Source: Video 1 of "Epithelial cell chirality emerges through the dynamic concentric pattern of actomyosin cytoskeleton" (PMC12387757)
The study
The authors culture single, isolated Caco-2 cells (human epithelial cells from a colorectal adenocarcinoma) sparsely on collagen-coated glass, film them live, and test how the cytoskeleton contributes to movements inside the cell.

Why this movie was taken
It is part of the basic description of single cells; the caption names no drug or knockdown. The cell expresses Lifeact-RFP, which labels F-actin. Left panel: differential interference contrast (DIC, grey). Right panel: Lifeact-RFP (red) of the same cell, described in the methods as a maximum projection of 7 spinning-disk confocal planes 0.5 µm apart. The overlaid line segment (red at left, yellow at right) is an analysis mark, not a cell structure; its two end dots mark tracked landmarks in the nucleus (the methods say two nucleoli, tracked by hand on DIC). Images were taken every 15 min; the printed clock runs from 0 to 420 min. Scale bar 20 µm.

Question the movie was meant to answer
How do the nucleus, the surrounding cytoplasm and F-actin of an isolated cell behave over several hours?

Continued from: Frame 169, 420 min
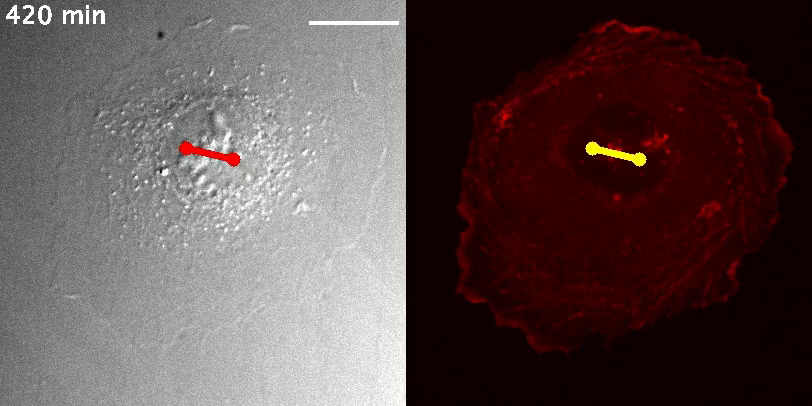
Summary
An isolated Caco-2 cell has no cell–cell junctions, so it balances cytoskeletal forces against collagen adhesion alone. Its nucleus turned clockwise as viewed throughout: about 115° by 90 min, past 200° by 165 min, roughly 310° by 240 min and about 590° by 420 min, averaging 21° per 15 min. The nucleolar line seemed to speed up around 255–285 min and 390–405 min, but the texture inside the nucleus in DIC kept close to the usual pace, so the turning was essentially steady. The bright granule, the vacuole (until 150 min) and Lifeact puncta circled the same way. The granular cytoplasm as a whole turned about 19–20° per 15 min out to some 14 µm from the nuclear centre, and in the same direction, with a weaker match and a smaller angle, out to 20 µm. The nucleus also drifted by several micrometres without a fixed direction.

Meanwhile the actin edge did not turn as a rim: its pattern showed no consistent rotation. Lamellae advanced and withdrew on changing sides, and the outline passed from lobed to D-shaped (240 min), polygonal (285 min) and rounder again (420 min). Through these reversals the cell spread from about 2,500 to 3,900 µm². Actin polymerisation and myosin II contraction probably drive this remodelling, and may supply torque through flow or contraction.

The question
The nucleus of this cell rotates persistently in one direction, about 1.6 turns in seven hours; the surrounding cytoplasm rotates with it at nearly the same rate, and F-actin at the edge remodels continuously without rotating as one body. The movie answers this clearly for the nucleus and for the cytoplasm close to it. It answers only partly for F-actin, because 15-min intervals and a maximum projection hide fast flow and separate layers, and because the Lifeact signal fades by about half or more, probably by bleaching. It does not identify the driving force or show how common rotation is. The study's companion movies, one cell each, point to actin: a nocodazole-treated cell still turned about 245° clockwise in 300 min, a latrunculin-treated cell showed no consistent rotation, and a blebbistatin-treated cell turned about 75° in three hours and then nearly stopped. Microtubule motors alone are therefore an unlikely driver.

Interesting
1. The nucleus never reversed despite repeated edge reversals. This could reflect intrinsic actin chirality or a random start that sustains itself. Fibroblasts on circular islands swirl counterclockwise, non-keratinocyte epithelial cells there stay at a non-chiral circular stage, and keratinocytes given low-dose latrunculin swirl clockwise with their nuclei, under control of DIAPH1 and VASP (PMC6432717). Persistence is certain here; chirality is a guess. Score direction in many cells with known viewing orientation, then deplete individual formins.

2. The cell's area grew by about half while the nuclear outline widened from about 17 to over 20 µm. In mesenchymal stem cells and some other lines, cell and nuclear projected areas rise together, probably because actin stress fibres compress the nucleus (PMC4177564). The spreading is clear here; that the nucleus flattened rather than grew is a guess, since there is no height information. Image nuclear height in 3D, and ask whether rotation slows as the nucleus flattens.

3. The nucleolar line changed length by up to a quarter and took uneven steps while the nuclear outline and interior texture turned smoothly, notably at 270–315 and 375–420 min. The nucleoli may shift inside the nucleus, or hand tracking may be imprecise; tilting of the whole nucleus fits less well. I am moderately sure the line is misleading there, but not of the cause. Label chromatin, nucleoli and lamina together and track them in 3D, with and without LINC disruption.

